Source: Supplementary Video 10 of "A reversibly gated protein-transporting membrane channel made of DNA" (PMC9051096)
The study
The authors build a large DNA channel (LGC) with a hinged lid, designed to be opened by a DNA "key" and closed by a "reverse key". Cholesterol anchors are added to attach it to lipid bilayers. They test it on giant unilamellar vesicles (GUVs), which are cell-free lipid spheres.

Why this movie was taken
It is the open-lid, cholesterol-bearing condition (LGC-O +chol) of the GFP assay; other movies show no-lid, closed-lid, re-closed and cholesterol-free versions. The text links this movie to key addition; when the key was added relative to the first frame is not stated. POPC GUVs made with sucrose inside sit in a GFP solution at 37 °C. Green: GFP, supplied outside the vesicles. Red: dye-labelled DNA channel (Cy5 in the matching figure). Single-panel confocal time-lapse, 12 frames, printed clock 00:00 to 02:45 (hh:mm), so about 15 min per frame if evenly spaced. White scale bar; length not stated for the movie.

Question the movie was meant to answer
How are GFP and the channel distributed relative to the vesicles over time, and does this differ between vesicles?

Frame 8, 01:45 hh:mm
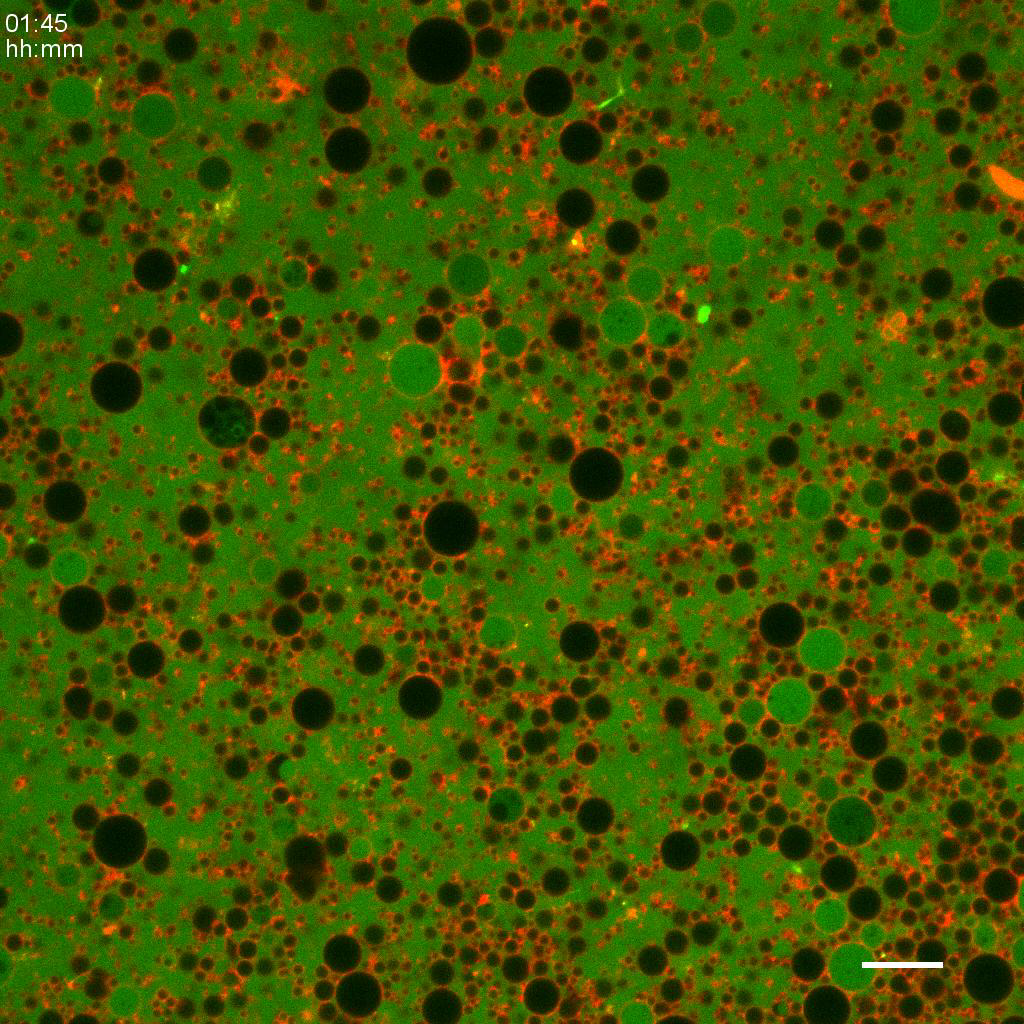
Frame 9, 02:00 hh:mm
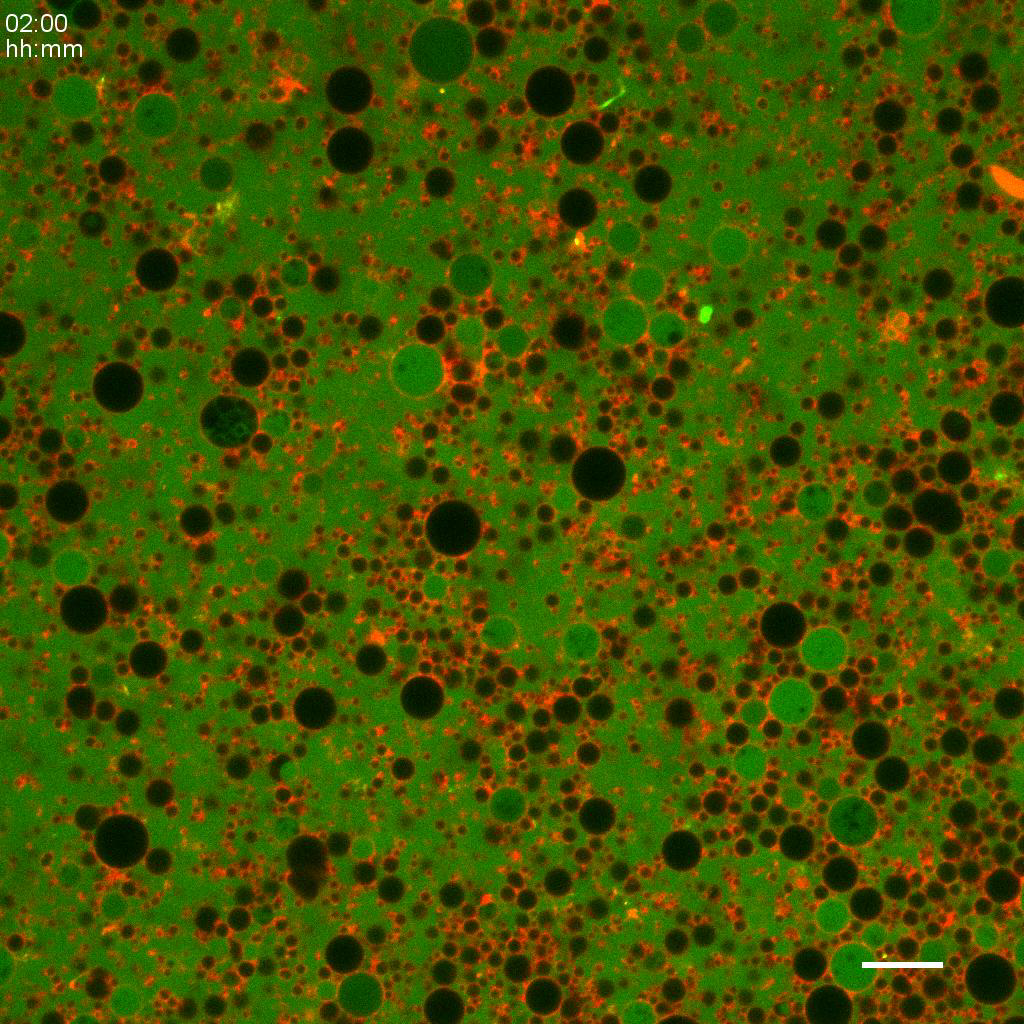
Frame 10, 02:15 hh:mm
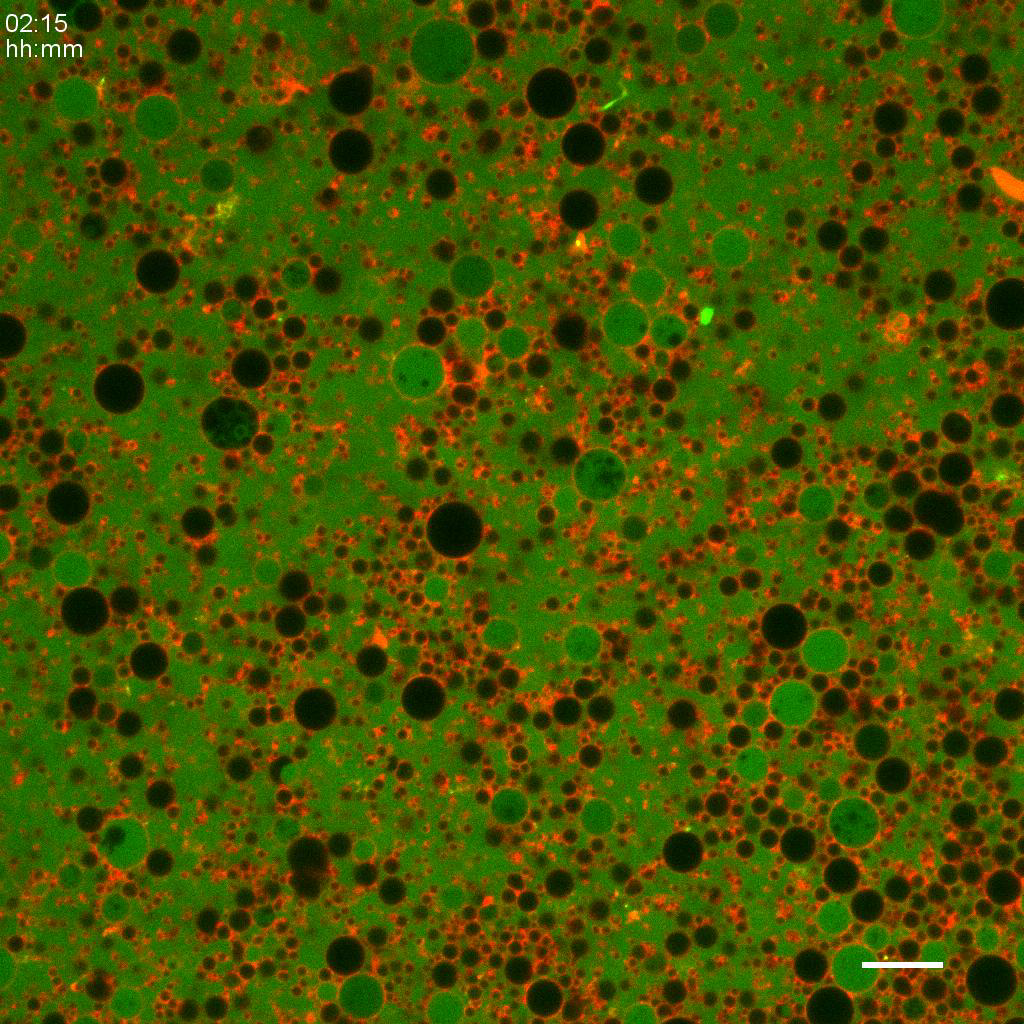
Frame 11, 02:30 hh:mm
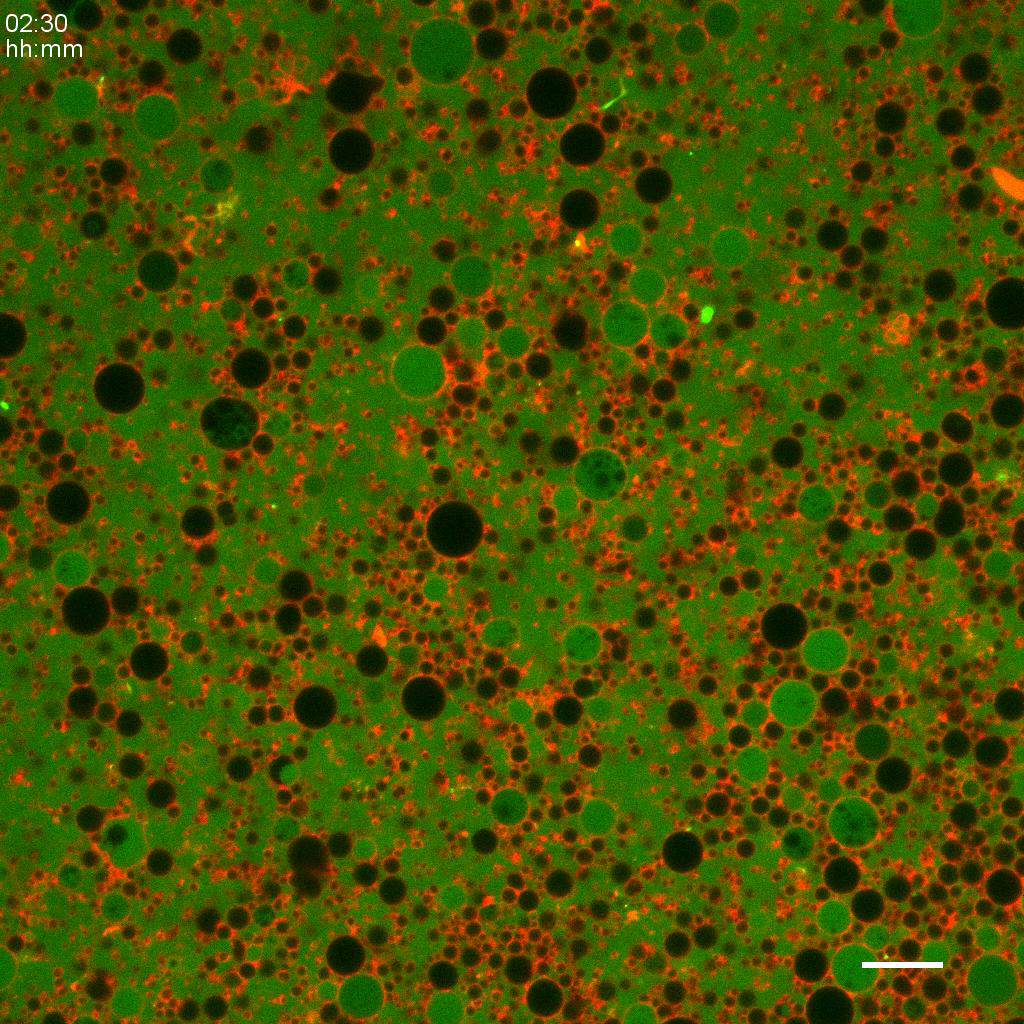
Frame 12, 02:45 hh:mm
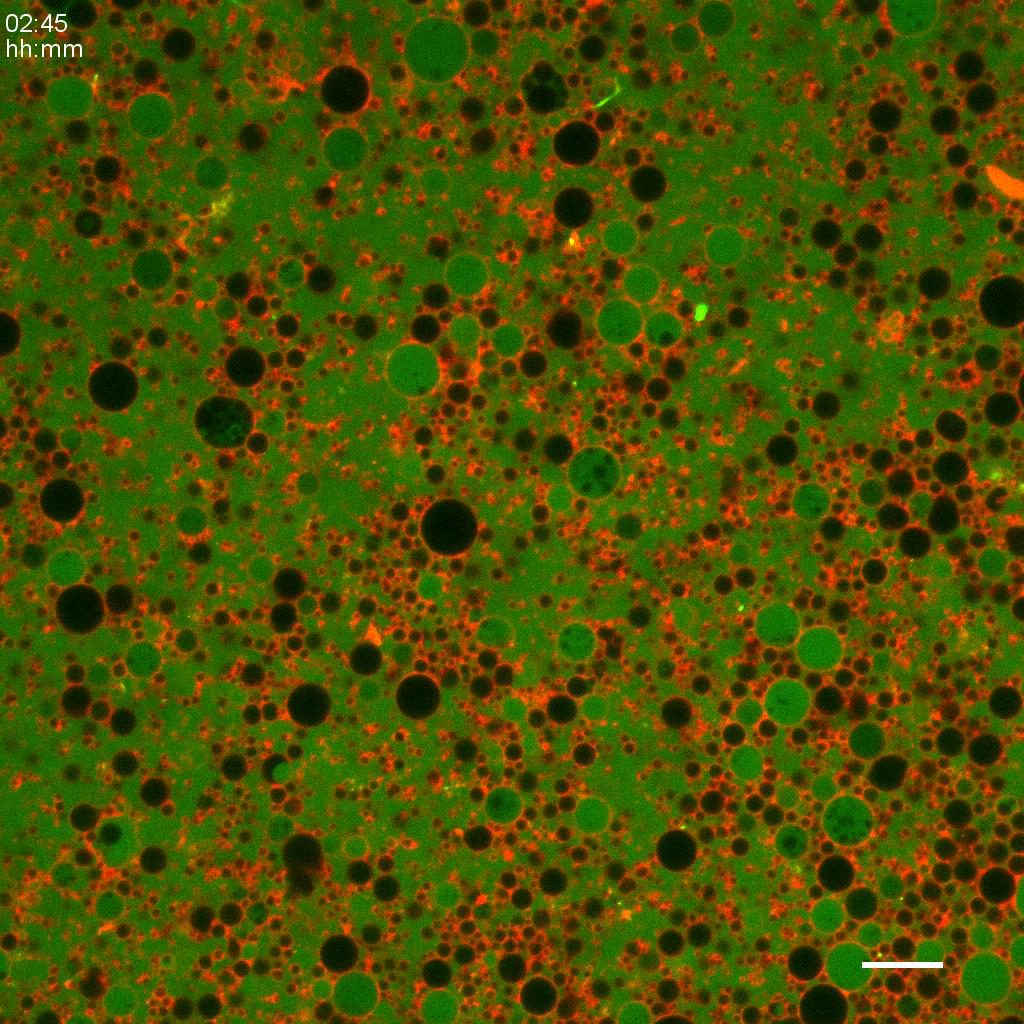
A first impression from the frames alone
GFP-free inner vesicles persist inside breached hosts. Seen: after the host lumen fills, distinct dark round bodies remain in it and shift between frames without visibly filling by 02:45. Established: a bilayer without pores excludes GFP. Inference: the open channel breaches only the outer bilayer, because origami added outside does not reach, or too rarely reaches, inner membranes. The channel would then act as a size filter that admits GFP but not another channel, giving a built-in sealed-membrane control in the same vesicle. A brief large rupture should have let origami in as well, so surviving sealed inner vesicles mildly favour channel-sized holes.

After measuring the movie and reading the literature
Some GFP-filled vesicles hold dark inner bodies
When giant lipid vesicles coated with an open DNA channel fill with GFP, about a third of those measured show dark round bodies inside, probably smaller sealed vesicles, that carry no visible channel dye.

What cannot be tested comes first: with no membrane dye, z-stack or deliberately ruptured host, neither the membrane around the inner bodies nor the reason they are spared can be shown.

Emulsion-made giant vesicles can enclose smaller ones (established). In a GFP bath these stay invisible until the host fills. In this movie host A is black at 02:00 and filled at 02:15 (green 22 to 82); three or four dark round bodies then appear and change place. Host C shows them from 01:30 to 02:45. Host B, which the reader also named, is weak. Across all 27 measurable filled hosts, dark bodies appear in 10, and in at least half the frames in 7; bright patches, the noise control, appear in 5 and 1. The observation is confirmed for A and C and for a minority of hosts overall. Whether a given body stays dark is unknown, because bodies cannot be followed between frames.

The clearer result is the channel dye. Measured as rim minus surround, 1 of 43 inner-body measurements exceeds +5, against 81% of 1,156 small outside bodies. The 43 come from only 10 hosts. An earlier, looser measure had some high inner values (90th percentile +33), and host F122 is ambiguous. The no-lid movie repeats the pattern more weakly: 6 of 30 hosts, 3 of 33 above +5, while only 60% of its outside bodies pass. One large inner body there is gone one frame later. The closed, re-closed and cholesterol-free movies hardly fill and cannot test it.

The reader's mechanism, that the channel sieves out other channels and that sparing favours channel-sized holes, is only partly supported. Inner membranes do seem unbreached and unlabelled. But lumen red behaves like GFP bleed-through, and the clearest outside solution late in the movie is near the same estimate, so free channel may simply be scarce; the median outside patch is brighter, which speaks against that. Three no-lid hosts stop at a constant partial level, as resealing would give. Oil droplets remain possible.

The text passages and GFP figures I opened do not show or mention inner bodies. The paper does report exclusion of 500 kDa dextran, so size selection is not new. Nested vesicles have been used to test passage of nystatin through an outer membrane (PMC12464136). What remains is a new case of a known kind, of modest interest as an unused internal control. Adding fresh channel after filling, with a lipid dye, would separate sieving from scarcity.

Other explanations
(1) Brief rupture or defect that reseals as the entry route, 0.35 for at least some hosts. For: three no-lid hosts stay at constant partial filling (0.55-0.56, 0.67-0.69, 0.70-0.72 of background over 8 frames). Against: others fill steadily (0.66 to 1.16), and such plateaus were not established for the open-lid movie. Inner bodies do not separate the routes.
(2) Scarcity of free channel rather than sieving, 0.4. For: lumen red rises with green (3.8 to 13.9 in A, 4.2 to 19.6 in B; slope about 0.16), as bleed-through would; the clearest outside patches at f12 have red 16-23 (2nd-10th percentile), near the roughly 17 that slope predicts (my calculation). Against: the median of those patches is 48.9, which may be free channel or out-of-focus membrane.
(3) Oil or lipid droplets, or out-of-plane shadows, 0.15. For: emulsion-made vesicles can hold oil (established), and there is no lipid dye. Against shadows: they appear only on filling and move within the host.
(4) Noise or compression, 0.05 for the whole pattern: bright patches occur in 7 of 127 host-frames against 33 dark, so a few single detections may be noise.

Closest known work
PMC12464136 (opened, passages): nystatin on multivesicular POPC/ergosterol vesicles; inner-vesicle rupture times test whether the agent crosses the outer membrane. Same: nested vesicles report passage through the outer membrane. Differs: small antibiotic, rupture timing, and the agent does pass. It cites Wheaten et al. 2013 for peptides with dye (not opened). PMC9051096 (source, opened): 500 kDa dextran excluded by the no-lid pore. PMC5036142 (not opened; abstract): large DNA nanopore, nested vesicles not in the opening shown. Only two searches. Left as new: inner bodies without channel dye in hosts filled through or alongside a large DNA-origami channel.

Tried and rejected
LoG counting (77 dark v 40 bright), replaced by area thresholds; the first version had a dark-favouring reference and hand-picked hosts, so it was repeated with symmetric thresholds on all filled hosts. Comparing absolute red inside (7-22) with outside (95) was dropped as the main test because outside values include haze (far median 72); rim minus surround is used instead. My earlier wording that inner rims are always at or below lumen was wrong: in hosts A, B, C, D two host-frames exceed it slightly (C f11 17.8 v 17.5, D f11 21.5 v 20.9). Sparing as evidence against rupture: rejected, since scarcity explains it too. Persistence of each body: not testable.

